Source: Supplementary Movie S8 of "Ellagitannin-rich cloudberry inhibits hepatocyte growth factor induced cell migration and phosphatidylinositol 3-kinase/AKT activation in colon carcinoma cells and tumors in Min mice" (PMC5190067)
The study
The authors test whether an extract of cloudberry, a berry rich in ellagitannins, affects the migration of human colon adenocarcinoma cells (HT29 and HCA7) and signalling through Met, the receptor for hepatocyte growth factor (HGF).

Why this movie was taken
It is one of the scratch wound assays. HCA7 cells were grown to a confluent monolayer on fibronectin-coated plastic, scratched with a pipette tip, rinsed, and given 40 ng/mL HGF together with 5 μL/mL cloudberry extract. A matching movie shows HGF without extract. Single panel, phase contrast, greyscale, no fluorescent marker, 20X objective. The paper states one image every 5 min for 16 h. No clock or scale bar is visible.

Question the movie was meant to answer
How do the cell sheets on either side of the scratch, and the bare area between them, behave over time with HGF and the extract present?

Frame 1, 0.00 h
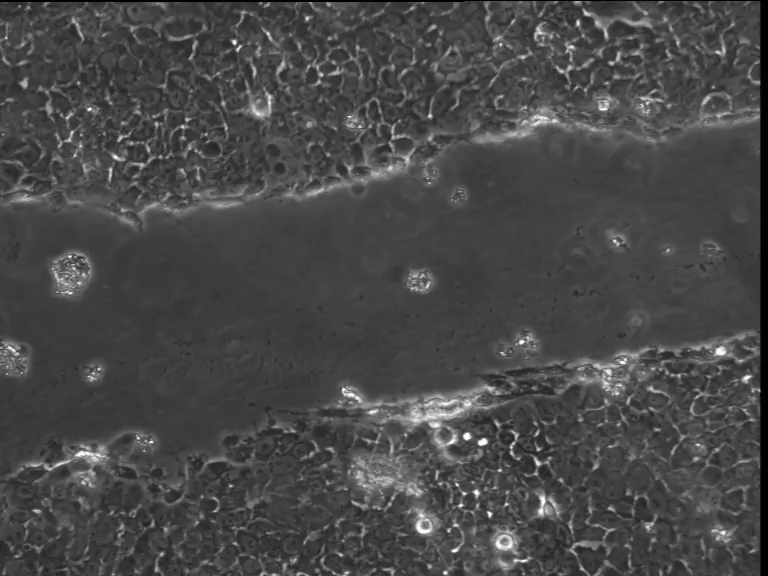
Two sheets of human colon carcinoma cells, probably HCA7, face each other across a fresh scratch. These cells keep much of their epithelial character: the sheets are packed cobblestones, with phase-bright borders where neighbours press together. In other epithelia, loss of neighbours on one side frees the margin cells to extend lamellipodia, grip the matrix through integrins and pull followers along through cadherin junctions. HGF normally strengthens this: it binds Met, whose kinase drives Ras–ERK, PI3K and Rac signalling, promoting protrusion and loosening junctions. The experiment asks whether cloudberry extract, rich in ellagitannins, blunts that response while HGF is present. This movie alone cannot settle it; the HGF-only movie is the comparison.

At this moment the sheets are wounded but not visibly migrating. Both margins are abrupt and phase-bright, and along parts of the lower one the cells are crushed or folded into a thick, streaked rim, as expected where a tip has sheared and rolled the layer back. No broad, thin lamellipodia reach into the gap. The gap holds only granular, refractile clumps, probably dead or torn-off cells that survived rinsing. Whether its fibronectin coat is intact cannot be seen. Some rounded, refractile cells within the lower sheet could be mitotic or dying.

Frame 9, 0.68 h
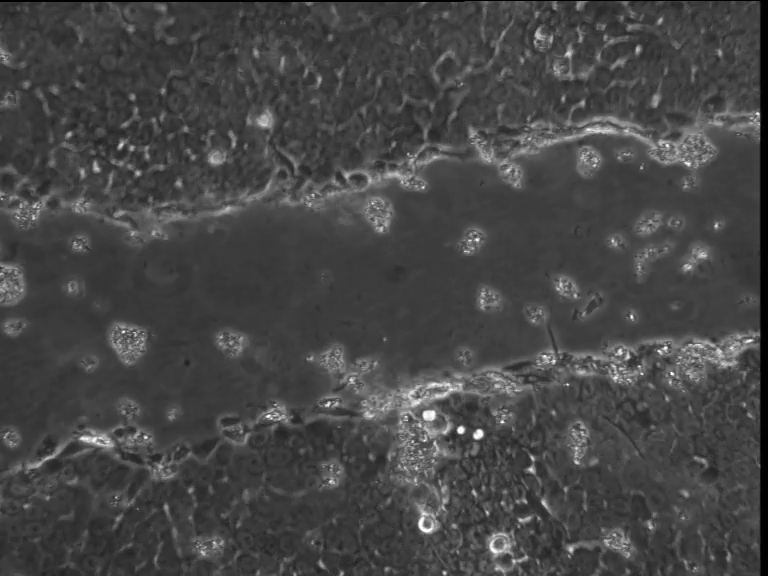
The sheets start closing the gap at once, without a visible lag. By 0.68 h cells behind both margins have moved toward each other by about a fifteenth of the starting gap, and cells several rows back follow at roughly half that speed. Release of a crowded monolayer would start such a flow: margin cells spread into free space and followers expand behind them through their junctions. HGF–Met–Rac signalling could add to it. No broad lamellipodia show, so the protrusions, if any, are thin or hidden.

Within about the first 15 minutes, most cells also lose the bright outlines around them. They are probably flattening and pressing back together after scratching and rinsing, though rewarming or restored calcium could do the same, and a small focus shift may exaggerate it. The change is uneven: cells around the damaged patch in the lower sheet keep a rough texture.

Granular clumps multiply in the gap and over both sheets, shifting or vanishing between frames, so they are loose material arriving from the medium. My earlier reading of them as cells left by the scratch is therefore too narrow: some may be extract particles or tannin–protein precipitates. If so, they could bind HGF or matrix protein, but nothing here tests that.

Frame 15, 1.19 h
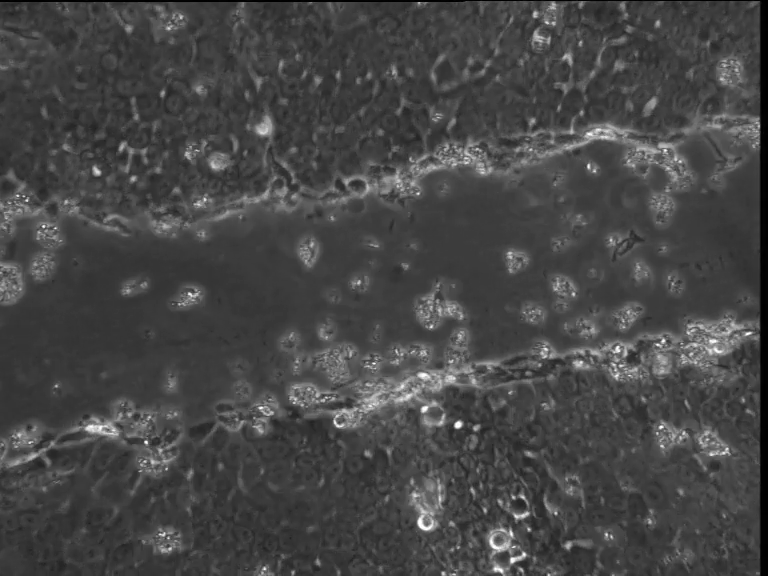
Both sheets are migrating, and at their fastest so far: in this half hour cells behind the margins converge by about another twentieth of the starting gap. The lower sheet leads slightly, mainly along the stretch away from the damaged patch. Both margins move as joined fronts without broad lamellipodia, so spreading and crawling are probably shared by many rows rather than driven by a few leaders. How much is HGF-driven cannot be told here. Bright gaps between cells in the upper sheet become somewhat fewer, consistent with continued flattening and junction resealing, though focus may contribute.

In the damaged patch of the lower sheet, a compact refractile sphere shrinks against a dim, ringed neighbour, and a second sphere nearby fades, perhaps dying cells breaking down. Part of the roughness I assigned to cells there was overlying debris, since a granular band over them clears.

Loose material also changes constantly. Large rafts come and go between frames, but several clumps now stay put in the gap and others gather along the lower margin, so some are probably sticking. Angular, rod-like fragments favour an extract or crystalline origin for part of it. Whether such deposits obstruct adhesion is untested.

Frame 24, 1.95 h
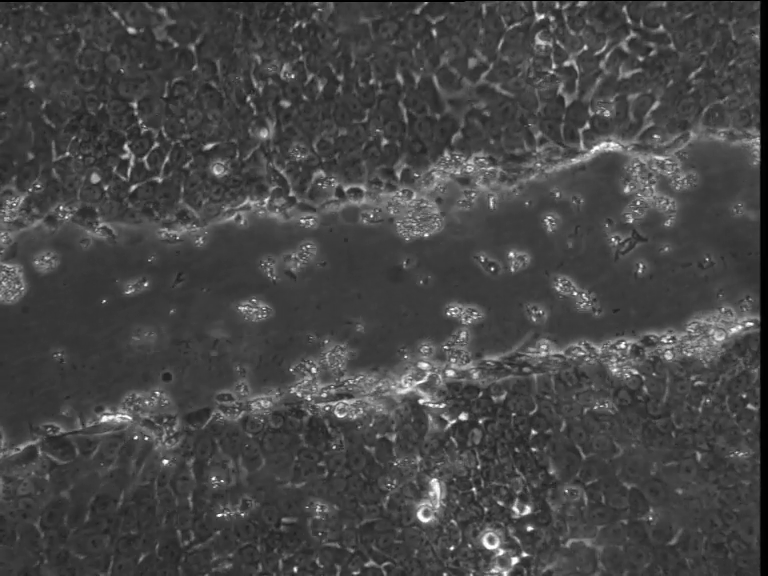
The sheets keep migrating: cells behind the two margins converge by roughly another fifteenth of the starting gap, and the open gap has now lost about a quarter of its width. Both sides contribute about equally. The lower sheet moves most along its less damaged stretch, and the upper sheet most around its indented notch, whose edge straightens. Margin cells spreading and crawling, with actomyosin tension evening out the edge, would explain this. A faint, thin flap appears at the lower margin only in the last frame, so it could be a first protrusion or passing material.

Within the upper sheet, bright borders between cells return progressively from about 1.5 h and become a connected network. This weakens my earlier account of steady flattening and resealing: either cells are drawing apart again through contraction or junction loosening, which HGF can promote, or sharper focus is revealing borders that persisted. Nuclei sharpen too, so focus must contribute, and Met activity cannot be inferred.

A ringed, probably dying cell behind the lower margin disappears, perhaps by detaching. Several deposits stay fixed in the gap while others keep exchanging, supporting partial adhesion.

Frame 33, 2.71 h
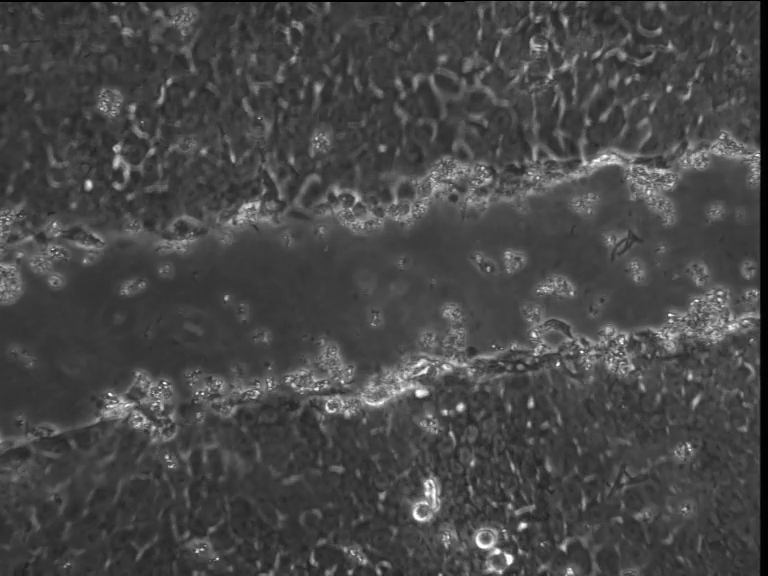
Closure continues at nearly three hours, but the two sheets no longer share it equally. The upper sheet keeps its pace, while the lower sheet slows to roughly half its early speed, without broad lamellipodia on either side. Cells behind the margins change shape. In the upper sheet the network of bright borders becomes thicker, curved ridges, many running toward the wound, and cells behind part of the lower margin form streaks converging on its rim. Probably tension from the moving edge is stretching followers through their junctions while cell tops dome up, and HGF–Met signalling could contribute. Nuclei blur over the same period, so a focal shift exaggerates the ridges.

The possible first protrusion at the lower margin was probably not one: a dark-rimmed arch appears close by at about 2.0 h, then holds its place without advancing, more like a settled fragment or folded cell.

Deposits increasingly bank against both margins, supporting adhesion there. They thicken along the lower one as it slows, so they could obstruct it, but the timing alone does not show cause, and crushed cells in that rim or an effect of the extract on Met could slow it too.

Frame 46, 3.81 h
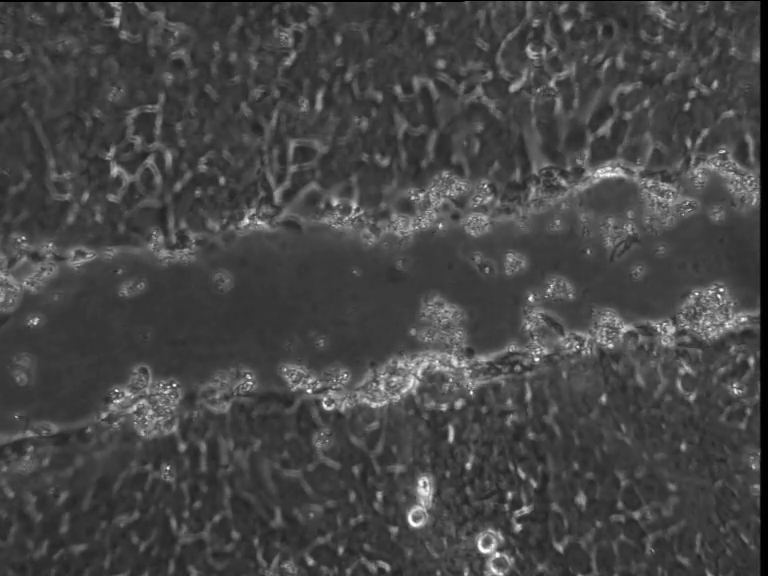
The upper sheet now does most of the closing. Against deposits that stay fixed in the gap, its margin continues forward by roughly a cell width, carrying dark bodies at its edge, while the lower sheet slows to its lowest speed so far. The advancing edge stays smooth and joined, so cells are probably moving as a sheet with cadherin junctions intact rather than scattering. Behind it, more bright borders run toward the wound and some cells broaden, consistent with pulling on followers.

In the notch beneath the bright arch of the upper margin, a faint domed zone develops from about 3.2 h. It could be a first lamella, but encroaching debris could outline the same shape.

The refractile spheres in the lower sheet persist for over an hour without visibly dividing, making mitosis less likely than dying or extruded cells. Deposits thicken along the lower rim, but the upper margin advances despite its own deposits, so they are not an absolute barrier.

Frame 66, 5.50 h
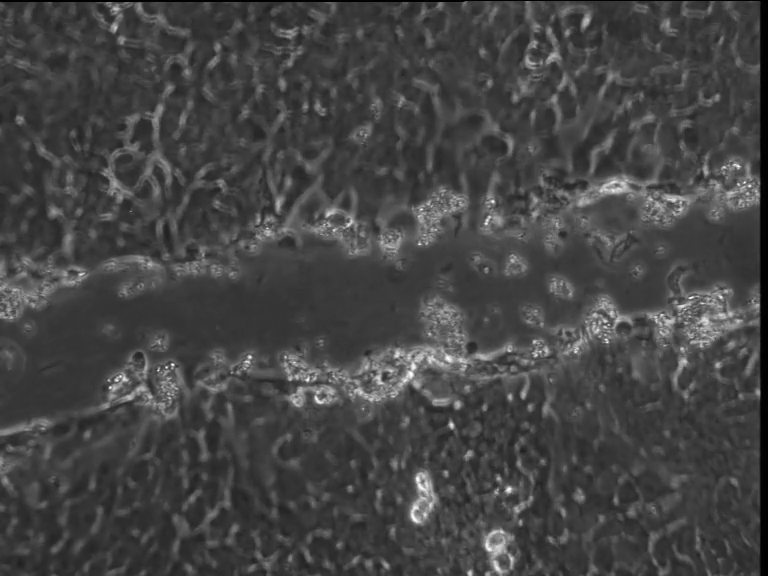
Both sheets keep migrating, and the gap narrows by about a fifth where closure is fastest; about half of its starting width is now gone. Relative to deposits that stay fixed in the gap, much of the upper margin keeps advancing, a little more slowly than before, nearly reaching some of them. The lower sheet picks up slightly after its slow spell, mainly where streaks behind its margin converge on the rim. The edges remain continuous, without scattered cells or broad visible lamellipodia. Collective crawling with junctions intact probably drives this, perhaps with protrusions hidden beneath the sheet; in other epithelia, follower cells do form such cryptic lamellipodia (PMC8784505).

Several cells behind the upper margin become broad and smooth between curved ridges, consistent with followers flattening and stretching as leaders pull.

The domed zone in the upper notch has not grown in nearly two hours, so my suggestion of a first lamella is weakened. Closure under HGF plus extract shows migration is not abolished; whether it is slowed needs the HGF-only movie.

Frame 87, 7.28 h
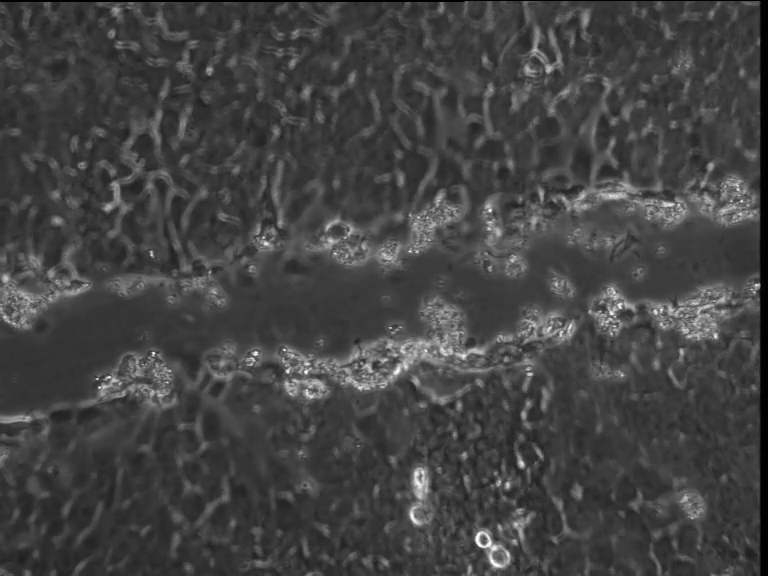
Both sheets keep migrating as joined epithelia, without acceleration: the gap loses roughly another fifth where closure is fastest, and much less around the upper notch, whose arch barely moves. The upper margin reaches two deposits still fixed in the gap and begins to merge with them, and part of the encrusted lower rim advances to meet another. Cells therefore crawl up to the deposits rather than pushing them, though whether they pass beneath cannot be seen.

In the lower sheet, ridges behind the margin gather into a fan converging on one short stretch between two deposits. This suggests a focus of traction, with one or a few leader-like cells pulling followers through cadherin junctions, or a local actomyosin pucker. No cell breaks away.

Behind the upper margin, a smooth rounded domain shrinks and disappears among ridges, perhaps a collapsing fluid-filled dome or a cell being stretched flat. The refractile cells in the lower sheet still do not visibly divide, further weakening mitosis.

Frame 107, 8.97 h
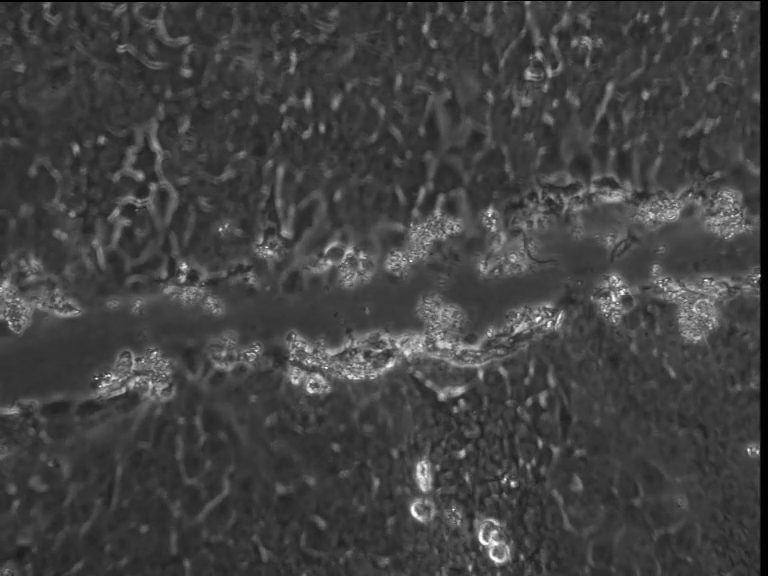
Both sheets keep migrating at a nearly steady rate, each at about the same speed overall, slower than in the first hours. Because the gap is now narrow, this removes roughly a third of its width along the middle stretch, where the upper sheet does most of the work. Its margin stays joined, so collective crawling through intact junctions remains the best reading. In places along it, a flat, dark cell body with a pale smooth fringe lies ahead of the ridged, deposit-laden rim, so thin cells or lamellae probably extend farther than the bright edge suggests. Some deposits on the upper margin ride forward with it while others in the gap stay fixed, and one that had been fixed for hours is lost at about 8 h. This qualifies my earlier claim that cells only crawl up to deposits: some are attached to cells.

In the lower sheet, the converging ridges become fainter, probably as followers flatten or local tension relaxes, so one persistent leader is less certain. Beside the damaged patch, whose cells stay small and crowded, a dark spindle persists from about 7.9 h, perhaps a cell or fold stretched between that patch and smoother neighbours.

A refractile sphere in the lower sheet enlarges and dims between 7.9 and 8.1 h, favouring swelling of a dying cell over division. The upper notch still lags.

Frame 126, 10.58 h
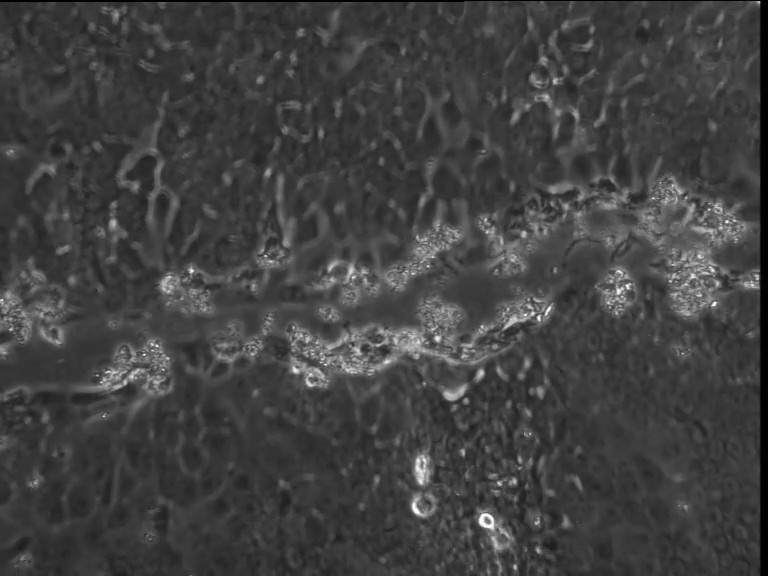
Both sheets keep migrating, and closure is fastest where they are already close: toward one end of the middle stretch, roughly half the remaining gap is lost, mostly through the upper sheet. The edges stay joined and no contact is certain, so contact inhibition cannot yet be judged. The lower sheet now does more of the work opposite the lagging upper notch, carrying one large deposit steadily forward, which strengthens the view that some deposits are attached to cells. A branched fragment in the gap stays fixed while a curved fibre beside it drifts, so material there differs in anchorage.

Behind the lower margin, streaks soften and more polygonal outlines appear, probably followers flattening as local tension eases, though focus may contribute.

One refractile pair in the lower sheet collapses: one partner shrinks and dims by about 10 h, leaving a small sphere and granular remains, further favouring death over mitosis. The other pair persists.

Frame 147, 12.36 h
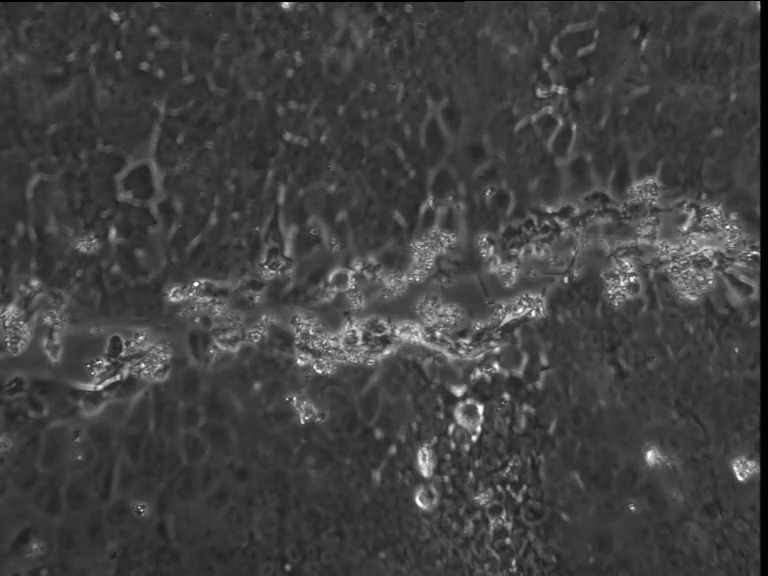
Both sheets keep closing as joined epithelia. The upper notch, which had lagged for hours, now moves again: its arch advances at least as far as the lower sheet opposite, and the two sides come close to meeting. The arch was therefore not permanently stuck; it may be catching up as its neighbours pull it along through their junctions. Beside the damaged patch the lower edge moves into the gap, and ridges form on both sides of a large deposit, so cells are probably advancing around or beneath it. From about 11.5 h, deposits carried by the two sheets merge at the far end, and ridges there fan toward the junction. Cell contact may lie underneath but is hidden, so contact inhibition still cannot be judged.

The branched fragment I called fixed shifts and straightens by 12.36 h, so it was only weakly held, or is now being displaced by cells.

In the upper sheet, some ridges fade and one narrow loop widens into a polygon, consistent with followers flattening.

In the lower sheet, the sphere left from the collapsed pair swells into a ring by 10.8 h and breaks into granules around 12 h, probably lysis. A larger bright-rimmed body appears nearby, perhaps a swollen cell or settled debris.

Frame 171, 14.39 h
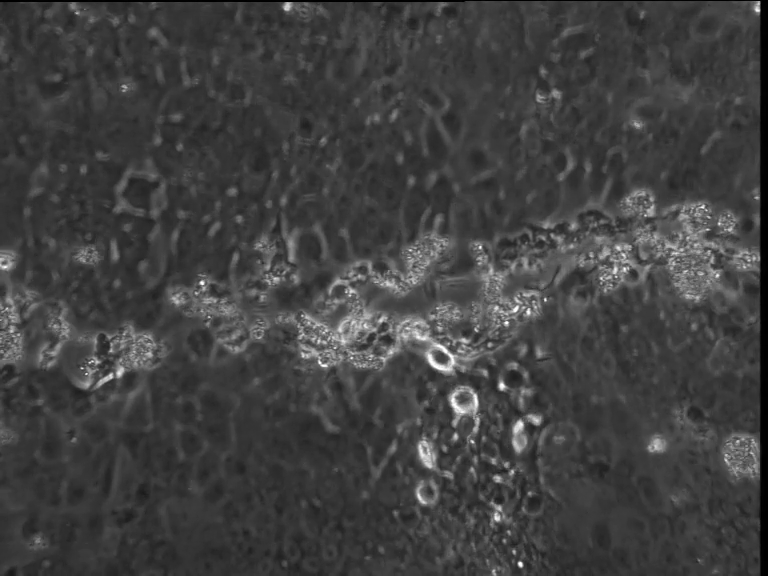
The sheets are finishing closure: the gap shrinks to a few narrow pockets between lines of deposits. Around the lagging notch, both the arch and the encrusted lower edge now advance, compressing material between them. At the far end, where deposits had already merged, the seam shifts little, and the ridges fanning toward it fade by about 14 h. This is what would be expected if opposing cells had met, formed junctions and stopped pulling, but deposits hide the contact, so contact inhibition remains a guess.

In the damaged patch, more cells or cell-sized bodies become swollen and phase-bright. One elongates from about 13 h just behind the rim and becomes a bright ring by 14 h; another enlarges from 13.4 h, then shrinks. The bright-rimmed body noted earlier persists and shifts slightly toward the wound, making loose debris less likely. These are probably injured cells swelling or being extruded as migration crowds them, though fluid-filled vacuoles could look similar. None visibly divides.

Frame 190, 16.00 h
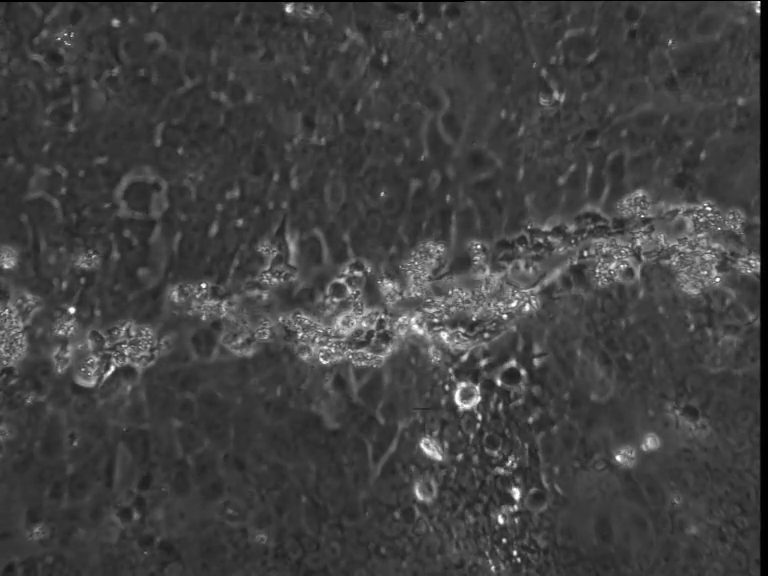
The sheets now slow as closure becomes nearly complete. Most of the seam barely shifts, while deposits on the upper side edge into the remaining central pocket and granular material fills it. Cells probably underlie part of this seam, but a continuous epithelium cannot be confirmed. The slowing fits contact inhibition, though deposits or loss of free space could also limit movement. A smooth, tapered band persists below the upper notch from about 15 h, perhaps a flattened cell edge or fold.

In the damaged patch, the ring behind the rim collapses into bright fragments by 14.65 h, and another swollen body shrinks to streaks by 14.9 h, favouring rupture of dying cells over stable vacuoles. Other rings persist. A second refractile body appears beside a lone sphere by 14.9 h without the sphere splitting, so it probably settled there.

Over 16 h, the sheets closed most of the wound collectively under HGF plus extract, without visible scattering. Whether the extract slowed them or altered Met signalling remains unknown without the HGF-only movie.

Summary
Colon carcinoma cells, probably HCA7, close the scratch as two joined epithelial sheets. In comparable epithelia, margin cells crawl on matrix through integrins, followers generate traction too (PMC6110746), and HGF–Met signalling promotes migration. None of these molecules is visible here, and any lamellipodia are at most faint pale fringes.

There is no visible lag. Both sheets move from the first frames, fastest in the first two hours, when the gap loses about a quarter of its width; cells several rows back follow at about half the margin's speed. The lower sheet leads slightly at first, then slows from about 2 h while deposits bank on its rim, so the upper sheet does most of the closing until about 5.5 h. About half the gap is gone by then. Both sides next advance at a similar, slower, nearly steady rate. By 10.58 h only a narrow channel remains along the middle stretch. The upper notch stalls from about 5 to 10 h, then moves again, and from 14 h movement slows along a deposit-filled seam. Curved ridges running toward the wound suggest that followers are stretched under tension. Meanwhile, cells in the damaged patch swell and some rupture.

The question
The movie answers the descriptive question largely. With HGF and extract present, both sheets migrate into the wound while staying joined, without visible scattering, and nearly close it by 16.00 h (0.00, 1.95, 5.50, 10.58, 16.00 h). The bare area fills from its margins while granular deposits collect, and these finally hide whether opposing cells form a continuous layer. Migration is therefore not abolished. The HGF-only HCA7 movie gives a first comparison: there, too, the sheets move at once, but the gap loses about three quarters of its open width by 3.8 h and is essentially closed by about 7.3 h. Over those first 3.8 h its cells converge about a third faster, from a gap about an eighth narrower. This fits slowing by the extract, but it is one wound per condition, the rims differ in damage and only the extract wound is encrusted. Replicates, an untreated control and a phospho-Met measurement are needed, and nothing here reports Met. The cells look like the HGF-only HCA7 sheets and unlike the looser HT29 margins, which supports the identification.

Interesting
1. Deposits multiply by 1.95 h; some stay fixed, while others ride with the advancing sheets. Similar granular material appears in the HT29 movie with extract, and little or none in the two HGF-only wounds, so it probably comes from the extract, perhaps as tannin–protein complexes that bind matrix or HGF. Adhesion is fairly certain, composition is not. Image extract medium without cells, filter it, and measure free HGF by ELISA.

2. Refractile bodies persist and multiply in the damaged patch (5.50–16.00 h), some ringing and then fragmenting. Ringed, swelling bodies also occur in the HGF-only HCA7 sheets, so extract toxicity is not required; delayed death after scraping or crowding-driven extrusion would do. Death is likely for several, its cause unknown. Use propidium iodide and a caspase-3/7 reporter, with and without extract, and compare scraped with barrier-made wounds.

3. Ridges orient toward the wound and later fade in the lower sheet, suggesting that tension spreads through followers and then relaxes. Bright borders also fade, return and fade again in the HGF-only HCA7 sheets, so this cycle is not specific to the extract. Confidence is moderate, because focus alters the ridges and ringed zones in the upper sheet (5.50, 16.00 h) could instead be fluid-filled domes. Test with traction microscopy, F-actin and E-cadherin imaging, myosin inhibition and confocal sections.

